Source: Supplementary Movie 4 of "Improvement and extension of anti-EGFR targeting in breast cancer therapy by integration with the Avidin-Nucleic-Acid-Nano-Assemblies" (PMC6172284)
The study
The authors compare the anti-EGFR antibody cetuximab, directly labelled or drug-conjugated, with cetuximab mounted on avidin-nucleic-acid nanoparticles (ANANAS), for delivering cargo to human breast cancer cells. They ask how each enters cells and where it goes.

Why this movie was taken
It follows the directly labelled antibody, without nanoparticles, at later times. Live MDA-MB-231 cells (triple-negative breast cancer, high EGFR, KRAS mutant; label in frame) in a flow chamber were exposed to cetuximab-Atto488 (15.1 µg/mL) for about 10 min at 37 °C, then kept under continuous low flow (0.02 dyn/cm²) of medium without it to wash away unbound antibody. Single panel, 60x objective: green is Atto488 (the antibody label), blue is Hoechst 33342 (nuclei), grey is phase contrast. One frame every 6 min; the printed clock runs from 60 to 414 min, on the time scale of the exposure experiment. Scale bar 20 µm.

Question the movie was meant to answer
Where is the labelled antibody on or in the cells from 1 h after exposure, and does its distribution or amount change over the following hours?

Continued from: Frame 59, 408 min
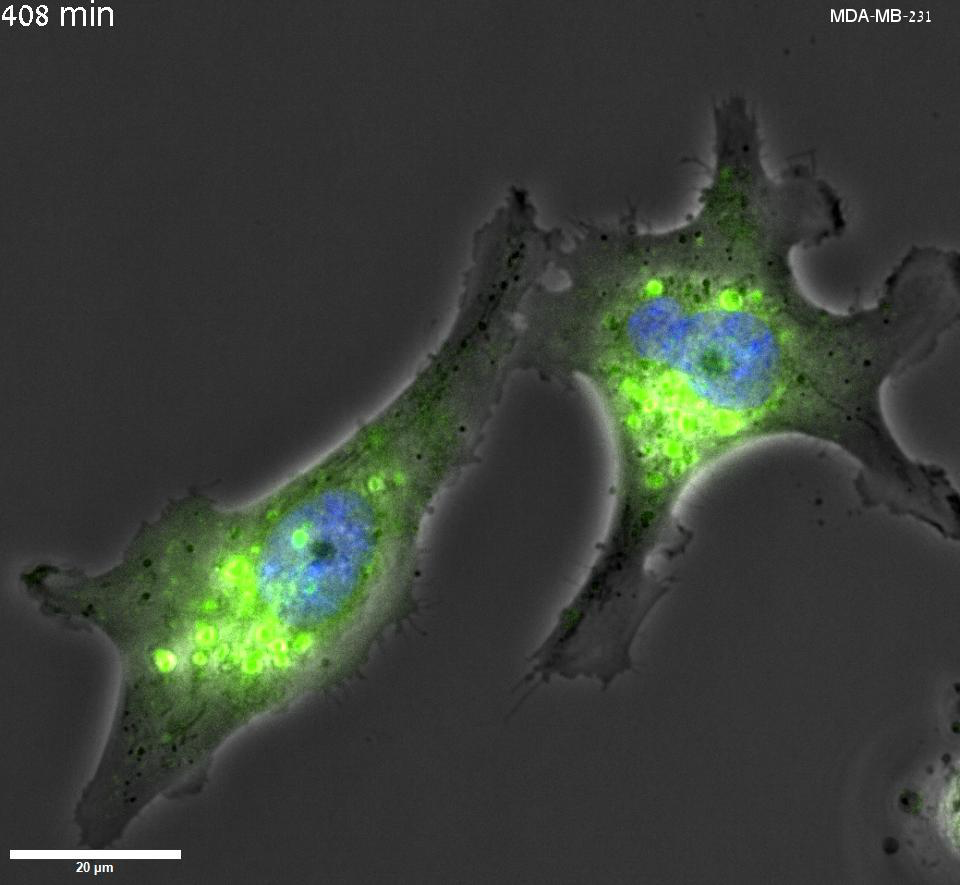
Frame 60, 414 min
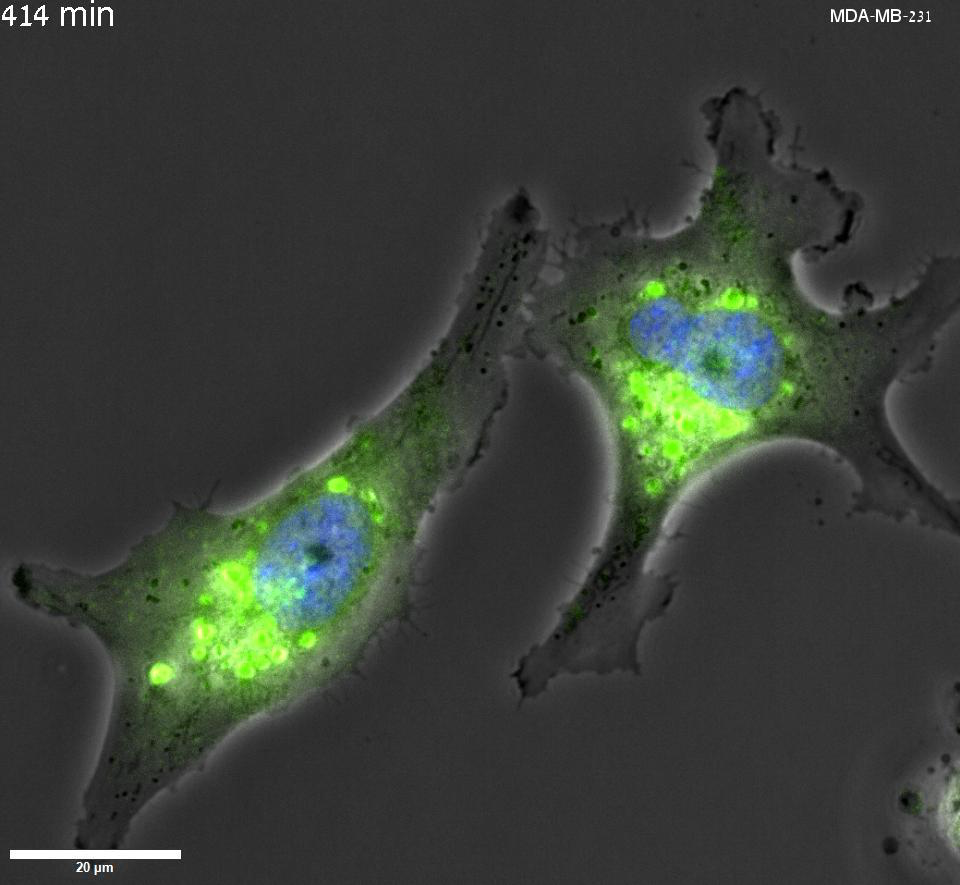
The lower cell moves a large antibody-containing compartment off its nucleus. The bright Atto488 body that lay beside the nucleolus is gone, and a similar, strongly labelled body now sits at the nuclear margin facing the neighbour, about 7–8 µm away. If they are the same compartment, it moved at an average of over 1 µm/min, easily within reach of microtubule motors, and in the same general direction as its jump over the preceding 6 min. The dimmer, hollow-looking vesicle that has long sat at this margin is still there beside it, so it is not the source. A 6-min gap cannot prove identity, but the disappearance strengthens the view that the body lay above or below the nucleus.

The main antibody mass stays juxtanuclear, while the outlying body moves about 1.5 µm farther out. The upper cell keeps its cluster and extends ruffled, weakly labelled edges on several arms, so motility continues.

At this last time point, most visible dye remains in large, mobile perinuclear compartments, with no obvious loss. Weak diffuse signal remains, but the movie cannot separate surface antibody from recycling vesicles or blur, nor intact antibody from degraded.

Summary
EGFR on these MDA-MB-231 cells is the presumed carrier that brings bound cetuximab into the endocytic pathway, where it can be recycled, retained or degraded. At 60 min the upper cell already holds Atto488 puncta beside its lobed nucleus, while the lower cell has scattered puncta and diffuse label out to its margins. By 156 min both cells contain larger, brighter bodies, many about 2 µm across. In the lower cell these build a juxtanuclear cluster by about 204 min, as outer label fades and the nucleus rotates and shifts inward; they then separate, regroup toward the tail and rearrange through 414 min, probably by dynein- and kinesin-driven transport with some fusion. By 414 min each cell has a dense juxtanuclear mass plus a few outlying bodies. One body over the lower nucleus probably jumps to the nuclear margin in the last two intervals. Both cells keep protruding, retracting and touching, and their thin fronts carry little label.

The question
The movie answers partly. Location is clear: much antibody dye is already in intracellular puncta at 60 min, and it becomes concentrated in large perinuclear bodies that dominate from about 204 min on. Distribution changes mainly in the first two to three hours. In the lower cell, label over and within about 8 µm of the nucleus rises from about 44% to 63% of the total by 204 min, ending near 55%, and the outermost cytoplasm loses roughly a third to a half of its haze by about 230 min, then shows no steady further decline. Bodies become larger and brighter, but not clearly fewer. Amount changes little: summed label stays within about 10% of its starting value in the lower cell and rises by up to a fifth in the upper one. Bright bodies saturate the display, so this is a lower bound rather than a true dye count. The same cells show no such signal before antibody in the study's earlier movie, so autofluorescence contributes little. Widefield imaging without membrane or organelle markers cannot separate surface from recycling antibody or identify lysosomes. Atto488 cannot show whether antibody is intact. Only two cells are well seen.

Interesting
First, labelled bodies enlarge to about 2–3 µm (156–414 min). Their bright outlines come from phase contrast; where the label is not saturated it fills the bodies, so membrane retention is not shown. They may be late endosomes or lysosomes swollen by fusion, cargo load or light. Round perinuclear bodies also form in the nanoparticle movie, in both cell lines, so they are not peculiar to free cetuximab. Enlargement is fairly certain, the cause is not. Test with LAMP1 and Rab7 markers, confocal imaging, and unlabelled-antibody and no-illumination controls.

Second, perinuclear label brightens long after washout, with the area of bright label in the lower cell rising more than fourfold between 60 and 204 min and then levelling off. Because the total hardly changes while the periphery dims, redistribution from surface or dispersed vesicles is the simplest explanation; dequenching during proteolysis or crowding in thicker cytoplasm could add to it. Confidence is moderate. Test with surface acid-stripping or anti-Atto488 quenching, protease inhibitors, and intact-antibody measurement by gel.

Third, phase-dark granules around the nuclei become fewer in both cells, by roughly 40–50% between 60 and 414 min, mostly after about 230 min. They were present before antibody exposure. They may be lipid droplets being consumed, or vesicles merging with labelled compartments; focus change or crowding could mimic this. Confidence is low to moderate. Test with a lipid dye, z-stacks and antibody-free cells.

